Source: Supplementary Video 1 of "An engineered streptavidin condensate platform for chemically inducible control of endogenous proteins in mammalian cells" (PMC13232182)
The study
The authors build synthetic protein condensates that carry streptavidin inside cultured mammalian cells, and test how proteins tagged with a short streptavidin-binding peptide (SBP) behave with them. Biotin, a small molecule that also binds streptavidin, is added to the medium during filming.

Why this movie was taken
It is part of the basic characterisation of the system with an overexpressed model cargo. Live human U2OS cells express the condensate scaffold PB1-mCherry-streptavidin (magenta) and the cargo SBP-YFP (green). Three panels show the same field: SBP-YFP on the left, PB1-mCherry-streptavidin in the middle, merge on the right. Wide-field fluorescence, 60x oil objective, 37 °C, one image every 20 s. The printed clock runs from -3.0 to 30.0 min; 200 µM biotin is added at time 0, and a '+ Biotin' label is printed in later frames. Scale bar 10 µm.

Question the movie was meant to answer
Where is the SBP-YFP signal relative to the scaffold signal over time, and does the distribution, brightness or shape of either signal change after biotin is added, and if so how quickly?

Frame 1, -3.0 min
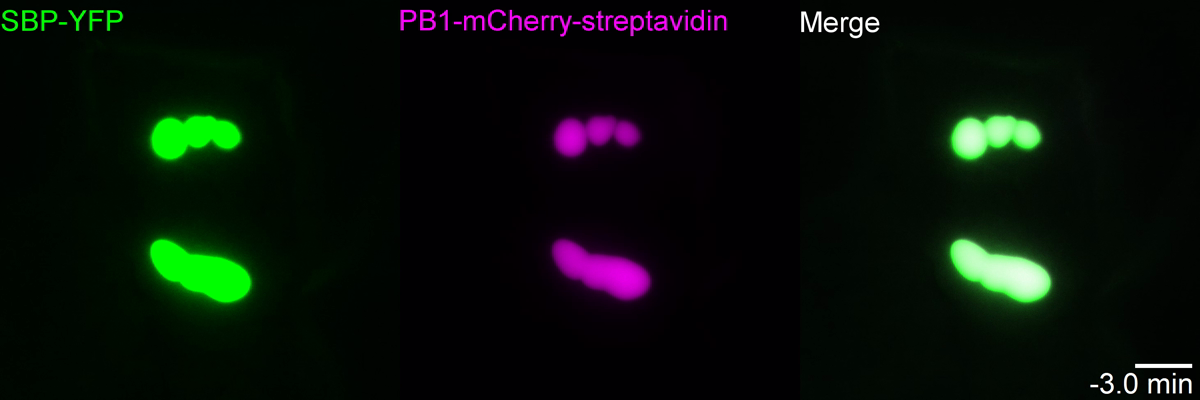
The U2OS cells hold nearly all their visible SBP-YFP inside the synthetic condensates, the loaded state expected before biotin. In other work, PB1 domains link into chains and streptavidin assembles into tetramers; a fusion of the two can therefore crosslink into a dense, membraneless network, probably how this scaffold condenses. Streptavidin's biotin pockets also give the network many docking sites for SBP, which binds with nanomolar affinity. Biotin binds the overlapping site far more tightly, so once it enters the cell it should occupy the pockets and keep SBP from rebinding. Because scaffold assembly should not need SBP, the experiment can ask whether cargo leaves while the condensate stays, and how fast.

Three minutes before addition, SBP-YFP and PB1-mCherry-streptavidin fill the same two clusters of micrometre-sized bodies, while the surrounding cytoplasm is almost dark in YFP, with only a faint cell outline. Cargo therefore appears strongly enriched, although YFP looks saturated at this display, which could hide internal differences and early losses. The rounded lobes touch but keep their necks, suggesting droplets that fuse slowly or have partly gelled; a single frame cannot show which. Whether both clusters share one cell is also unclear.

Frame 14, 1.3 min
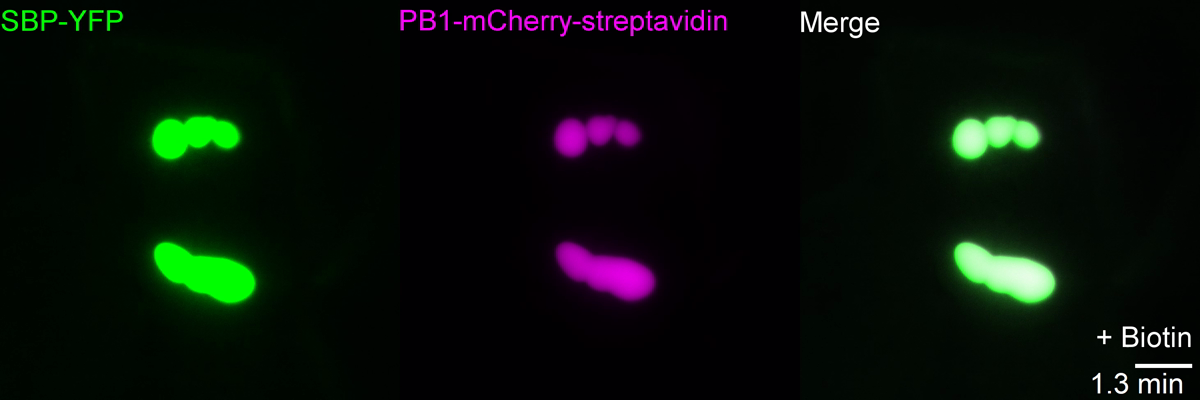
The condensates still hold almost all their SBP-YFP 1.3 minutes after biotin was added. The stronger evidence is the cytoplasm, which is not saturated and should brighten if much cargo escaped, yet it stays as dark in YFP as before addition. Only the outermost micrometre of the smallest lobe, at the free end of the upper cluster, looks about a tenth dimmer, perhaps a first loss or a small shift of the rim. The condensates otherwise remain saturated in YFP, so a small loss inside could go unseen.

A short lag is plausible: biotin has to mix through the medium, cross the plasma membrane and fill a dense store of streptavidin sites. In other cells slow biotin uptake, mostly through the transporter SMVT, limits the release of SBP-tagged cargo (PMC12708715). Purified SBP also leaves streptavidin slowly by itself, with half-lives of about 14 to 23 minutes calculated from reported off-rates (PMC3712923). The frames cannot tell which step is limiting.

PB1-mCherry-streptavidin keeps its brightness and outline, so the scaffold shows no early response either. Its lobes keep their necks for over four minutes, across the baseline and after addition, which favours very slow fusion or a partly gelled network over freely flowing droplets.

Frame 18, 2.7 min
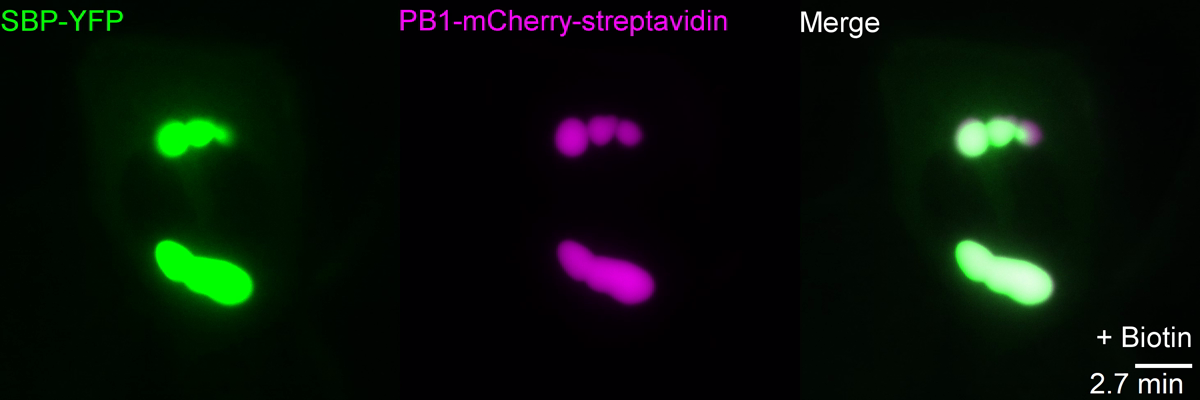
The condensates have begun to release SBP-YFP, visibly from about 1.7 minutes after biotin. The smallest lobe of the upper cluster leads: its YFP retreats from the free outer end toward its neighbour, leaving scaffold without matching cargo, while the larger lobes lose only a little at their rims. The lower cluster also starts to dim at one rim, at the end on the same flank of the cell, although that lobe is its largest.

This outside-in loss probably reflects biotin being captured by the first empty or vacated streptavidin sites it meets, so that a front advances only as each layer fills. A small lobe has more surface per site and should empty sooner, but the shared side suggests that the direction of biotin supply may matter too. YFP saturation could still hide losses in the cores.

Freed cargo spreads through the cytoplasm, which brightens faintly from about 2.0 minutes and mainly between 2.3 and 2.7 minutes. The glow is strongest near the upper cluster but reaches both, suggesting that they share one cell. Darker oval areas between them are probably nuclear, where SBP-YFP has not yet accumulated. PB1-mCherry-streptavidin keeps its shape and brightness, so cargo is leaving without the scaffold dissolving.

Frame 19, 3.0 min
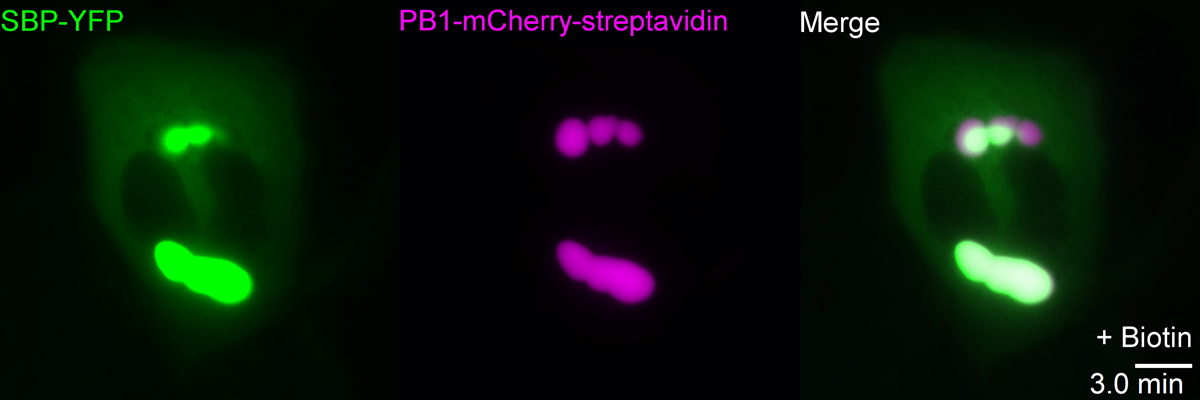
Release is now accelerating: the cytoplasm brightens more in these 20 s than in all the time since biotin was added. The freed SBP-YFP is not yet even. The cytoplasm beyond the upper cluster and between the two dark ovals is at least twice as bright as the opposite cell tip, as expected while cargo spreads from the cluster that is emptying.

The smallest lobe is almost empty. The two larger lobes of the upper cluster lose most cargo from the side facing away from the ovals, leaving loaded remnants nearer to them. This sharpening boundary supports an advancing biotin front; its lopsidedness may mean that more biotin arrives from one side, but this is a guess. The bigger lower cluster has lost only about its outermost micrometre, at one end, although saturation could hide losses elsewhere.

The two dark ovals are now clearly nuclei within one continuous cytoplasm, probably a binucleate cell. A protein of SBP-YFP's size should pass nuclear pores by slow diffusion, so nuclear filling would lag. PB1-mCherry-streptavidin is unchanged, so the emptied scaffold remains condensed without its cargo.

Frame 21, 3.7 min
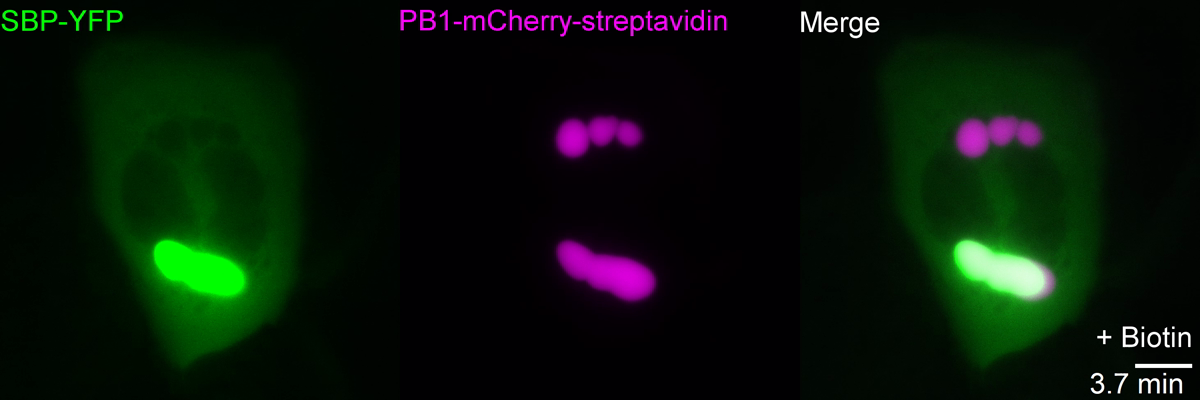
The upper cluster has released its last visible SBP-YFP: both loaded remnants vanish within 20 s, by 3.3 min. Such an abrupt finish fits a closing front, since a shrinking core holds ever fewer sites to fill. Emptying within about 2 minutes is much faster than the 14 to 23 minute half-life of purified SBP on streptavidin, so biotin probably hastens release rather than only blocking return. SBP grips two biotin pockets of the tetramer at once (PMC3712923), and biotin could take each pocket as one arm briefly lets go.

By 3.7 min all three lobes are roughly a fifth darker in YFP than the cytoplasm around them, so the emptied scaffold fails to recapture free cargo and probably admits less of it.

The larger lower cluster is now visibly unloading, mainly from its free end on the flank where the upper cluster also began, and a crescent of bare scaffold widens there. Its core stays saturated. The cell tip beside it brightens most, while the cytoplasm beyond the upper cluster dims by about a fifth, as expected when cargo from the finished cluster spreads out and a new source opens at the other end.

Both nuclei remain darker than the cytoplasm, and PB1-mCherry-streptavidin keeps its shape and brightness.

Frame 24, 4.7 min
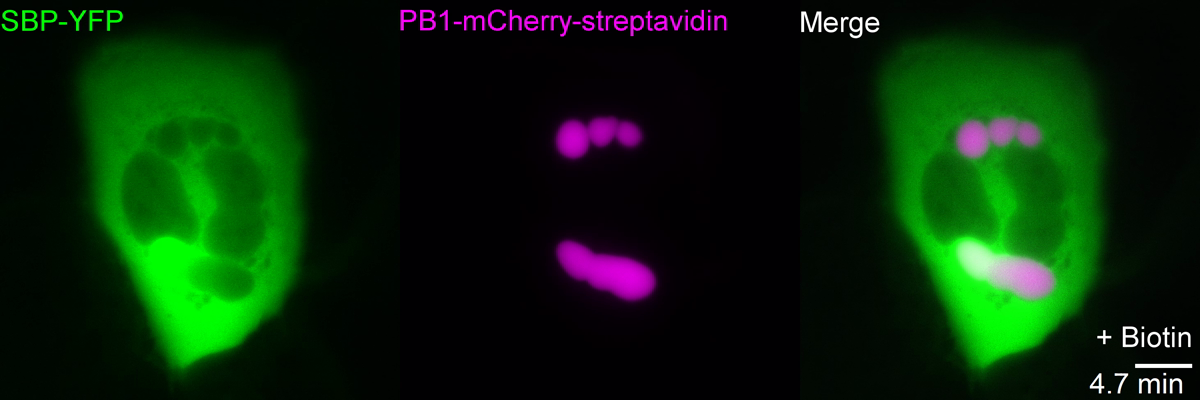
The larger lower cluster is now emptying in a one-way sweep along most of its length. The edge of bright SBP-YFP lies about 2.5 µm from the free end at 3.7 min, 5 to 6 µm at 4.0 min and 10 to 11 µm at 4.3 min, leaving only the opposite lobe clearly loaded. The front roughly doubles its depth every 20 s, which suits biotin with ever fewer sites left to fill, though saturation makes its exact position uncertain. The end that empties first has the brightest, probably thickest scaffold, so saturation in the thickest material cannot explain the direction.

By 4.7 min the emptied lobe is darker in YFP than the cytoplasm, so low occupancy by freed cargo recurs. The last lobe now merges with near-saturated cytoplasm, so its remaining load cannot be judged.

Freed cargo accumulates most in the adjacent cell tip, more than twice as bright as the far end, probably because the nuclei and cluster narrow the route, although cell thickness may contribute. Both nuclei brighten roughly in step with the cytoplasm and stay at little more than half the brightness of the strip between them, so out-of-focus cytoplasmic light could explain much of their rise. PB1-mCherry-streptavidin remains unchanged.

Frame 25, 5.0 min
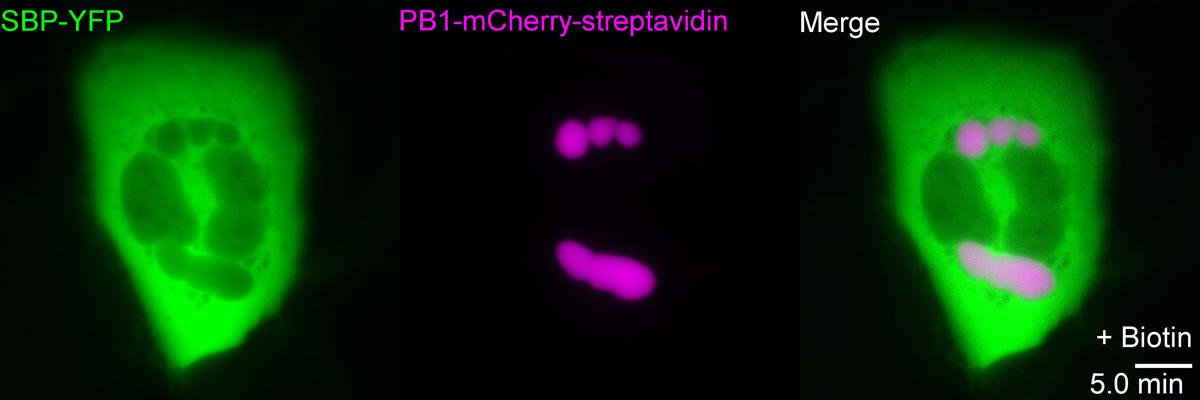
The condensates have now released all their visible SBP-YFP. The last loaded lobe of the larger cluster, at the end the sweep reached last, empties within 20 s and becomes darker in YFP than the cytoplasm. It was therefore still loaded at 4.7 min, which settles the earlier doubt. Emptying ends about 1.7 min after the smaller cluster finished, with the same abrupt finish, as expected if biotin must fill a larger store of sites. Some cargo could remain in the condensates, because out-of-focus cytoplasmic light adds to their YFP signal.

Freed SBP-YFP brightens the cytoplasm between the nuclei and on the far side, as expected while it mixes, although the tip near the larger cluster stays brightest. Both nuclei brighten further but still lag, which continues to fit slow pore entry.

PB1-mCherry-streptavidin keeps its brightness, outline and necks, so the scaffold needs no bound cargo to stay condensed, at least over these minutes.

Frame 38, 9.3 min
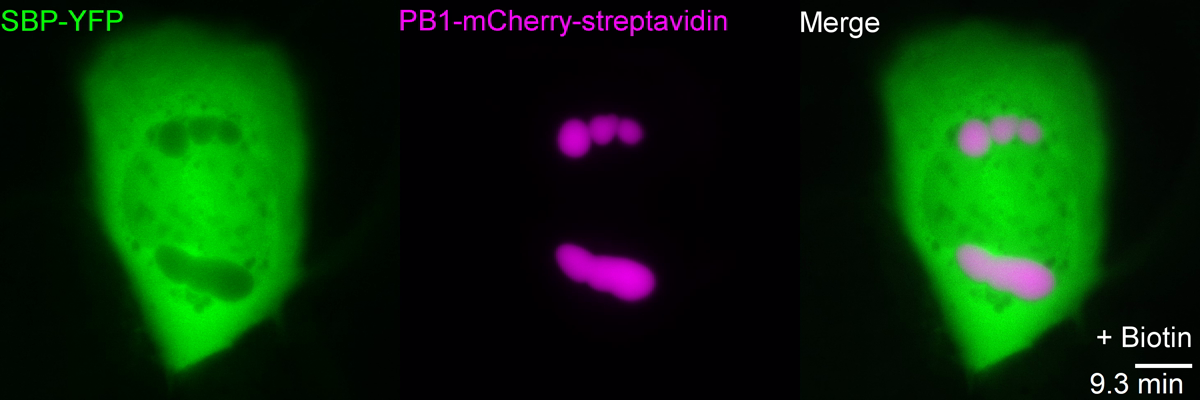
The nuclei now take up the freed SBP-YFP, slowly evening it out across the cell. Both brighten mostly between 5.0 and 7.0 min, with a half-time of about 1.1 to 1.4 min, and by 9.3 min they nearly match the cytoplasm, leaving only a faint outline of the oval one. Because the cytoplasm hardly brightens meanwhile, out-of-focus light cannot explain this, which strengthens the case for passage through nuclear pores. The oval and the indented nucleus fill at a similar pace, so neither envelope seems clearly leakier. Darker patches inside the nuclei are probably nucleoli, which seem to exclude cargo.

The cell tip loses its excess within about a minute, faster than the nuclei fill, so mixing through the cytoplasm outpaces pore entry; bleaching may contribute to its dimming.

The condensates stay darker in YFP than their surroundings for these four minutes. The larger cluster dims by a further seventh, much as the tip does, so this may be fading out-of-focus light or a last trace of release. Cargo crossed the same network when leaving, so slow entry is an unlikely reason for the darkness; low partitioning without free binding sites fits better. PB1-mCherry-streptavidin keeps its brightness, outline and necks, so the empty scaffold is stable.

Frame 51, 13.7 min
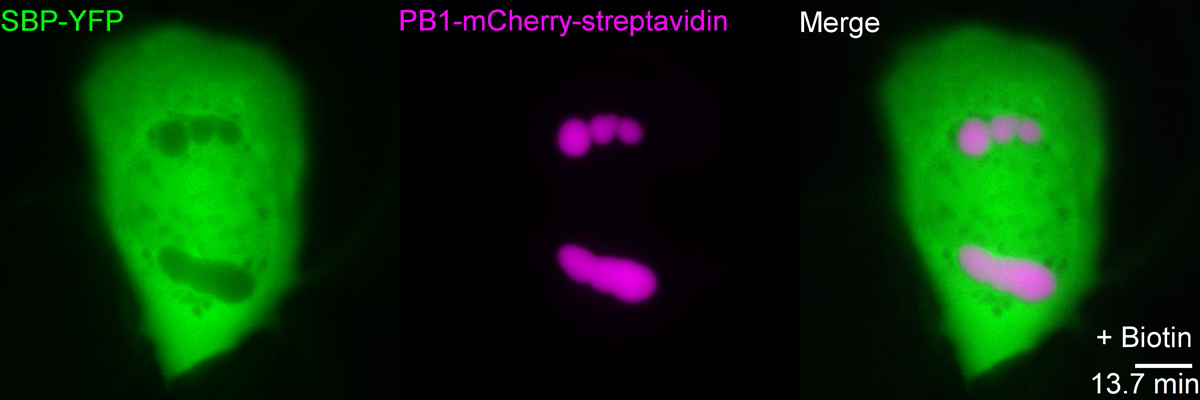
The cell has settled into a new steady state: SBP-YFP is spread through cytoplasm and nuclei, and the condensates stay empty. YFP over both nuclei stays level to within about 2% over these 4.3 minutes, so nuclear filling was essentially complete by 9 to 10 min. The darker patches inside, probably nucleoli, persist.

The condensates regain no visible cargo, although free SBP-YFP surrounds them, as expected if biotin keeps the streptavidin pockets occupied. Their thickest lobes look darkest in YFP. This suggests that much of the remaining signal is wide-field light from cytoplasm above and below, displaced most by the largest bodies, although some retained cargo cannot be excluded.

Small dark bodies beside the larger cluster, probably vesicles or lipid droplets, shift slightly, and the cell tip lengthens by about 1 µm, so the cell remains active. PB1-mCherry-streptavidin keeps its brightness and necks, which further favours a partly gelled or very viscous scaffold.

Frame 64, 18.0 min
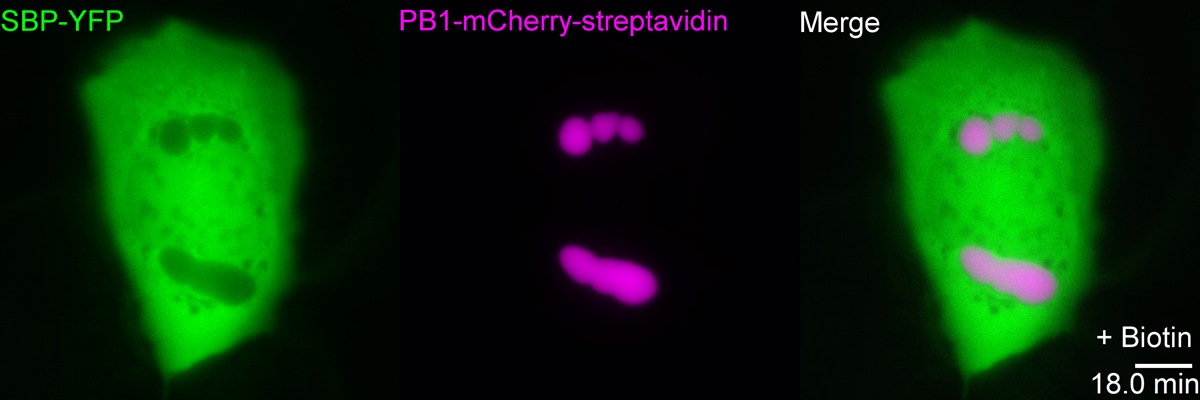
The released state holds: the condensates stay empty of visible SBP-YFP while the cell around them changes shape. The far end of the cell, beyond the smaller cluster, goes from a smooth curve to an angular margin between about 15 and 18 min, with a corner and a peak joined by straighter edges. Both long sides draw in, the side near the indented nucleus most, so the cell narrows by nearly 2 µm at the level of the nuclei. This probably reflects actomyosin tension pulling the edge in between points still held by adhesions, though a small focus shift could sharpen it too. Nothing here ties it to biotin.

The thin far-end cytoplasm becomes about a tenth brighter in YFP. Since the condensates have no visible cargo left to give, thickening as the margins draw in is a likelier cause than further release.

The two clusters drift about half a micrometre apart, perhaps as the narrowing cell pushes its contents along its length. PB1-mCherry-streptavidin keeps its brightness and necks as the cell edge moves, so this reshaping neither merges nor breaks up the scaffold.

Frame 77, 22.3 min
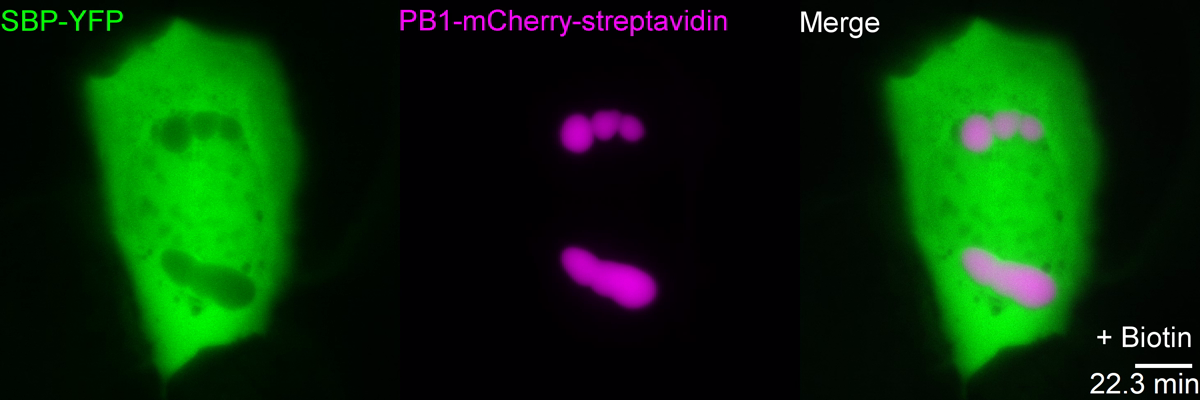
The released state still holds, while the cell goes on pulling in its edge. Beside the corner at the far end, beyond the smaller cluster, the margin bends inward from about 19 min and becomes a clear notch by 21 to 22 min, while the corner and the peak stay nearly in place. The edge of the tip near the larger cluster also becomes more concave, by about 1 µm. Inward arcs between fixed points are what contractile tension produces where adhesions hold only the corners. The cell narrows by a further 1 µm, the far-end cytoplasm brightens by about another sixth, as if thickening, and the two clusters move almost 1 µm further apart. Together these make retraction likelier than a focus shift, although adhesions and actomyosin are not labelled here, and no link to biotin or light exposure is shown.

The condensates regain no visible SBP-YFP more than 17 minutes after they emptied, so recapture remains blocked, as expected with biotin-filled pockets. SBP-YFP stays spread through cytoplasm and nuclei, except for the probable nucleoli. PB1-mCherry-streptavidin keeps its brightness and necks, so the empty scaffold tolerates this further reshaping too.

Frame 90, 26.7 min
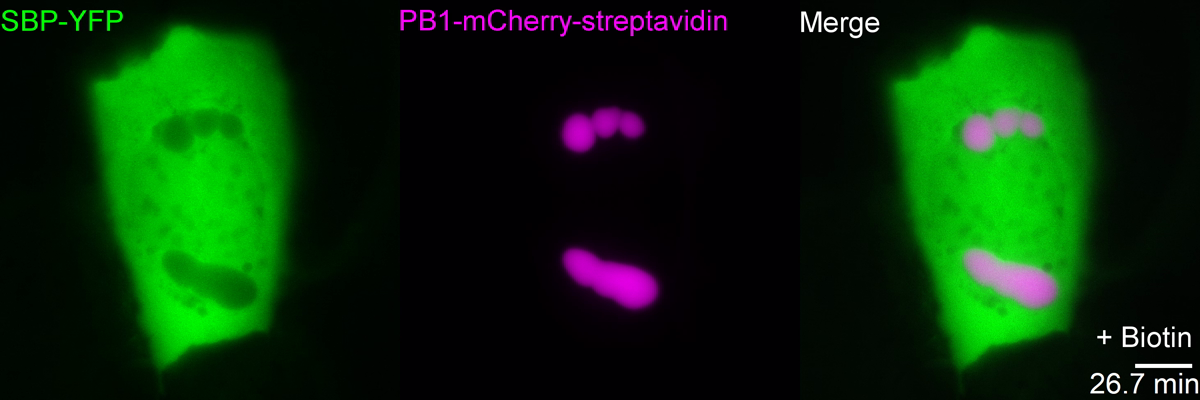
The cell keeps reshaping, but its edge now extends as well as retracts, while the condensates stay empty. The notch beside the far-end corner partly refills with a dim, thin margin from about 23.7 min, and its smooth arc becomes a stepped, ragged margin by 25.3 to 26.7 min. Local actin-driven protrusion or ruffling is the likely cause, so contraction alone no longer explains this edge.

The tip near the larger cluster instead draws back about 1.5 µm along a thin strand that was already attached there, leaving about 4 µm of it exposed. This resembles a retraction fibre, the membrane tether left when a cell edge withdraws from an adhesion, and supports tension there. The tip's concave edge becomes somewhat flatter as it shortens. Neither actin nor adhesions are labelled, and nothing ties these movements to biotin.

SBP-YFP remains spread through cytoplasm and nuclei, with no visible recapture more than 21 minutes after emptying. PB1-mCherry-streptavidin keeps its brightness and necks, so the scaffold stays condensed through both kinds of edge movement.

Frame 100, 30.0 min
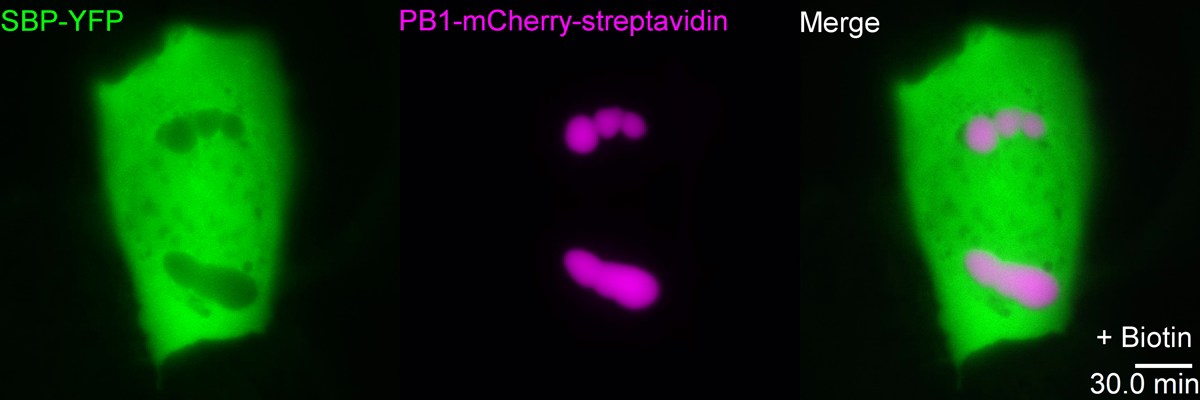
The condensates end the movie empty of visible SBP-YFP but intact, 25 minutes after the last lobe emptied. Freed cargo stays spread through cytoplasm and nuclei with no visible recapture, as expected if biotin holds the streptavidin pockets. PB1-mCherry-streptavidin has dimmed by only about 5% in 33 minutes, perhaps by bleaching, so biotin removes the cargo without dissolving its scaffold. The smaller cluster keeps its necks, though its chain of lobes bends a little more; the larger one has become about half a micrometre shorter and its deepest waist slightly shallower, so the scaffold may relax, but very slowly. The lag of about 1.5 minutes and emptying by 5 minutes describe this one cell with its large, overexpressed cargo load; smaller condensates may empty sooner.

The cell margin keeps changing. The ragged steps beside the far-end corner smooth back into an inward arc by about 29 to 30 min, so the earlier protrusion or ruffling was short-lived and tension probably shapes this edge again. The tip near the larger cluster shortens by about another 1 µm, its thin strand still attached. The small dark bodies beside that cluster rearrange, consistent with mobile vesicles or lipid droplets; no separate scaffold signal marks them, so they are probably not condensate fragments.

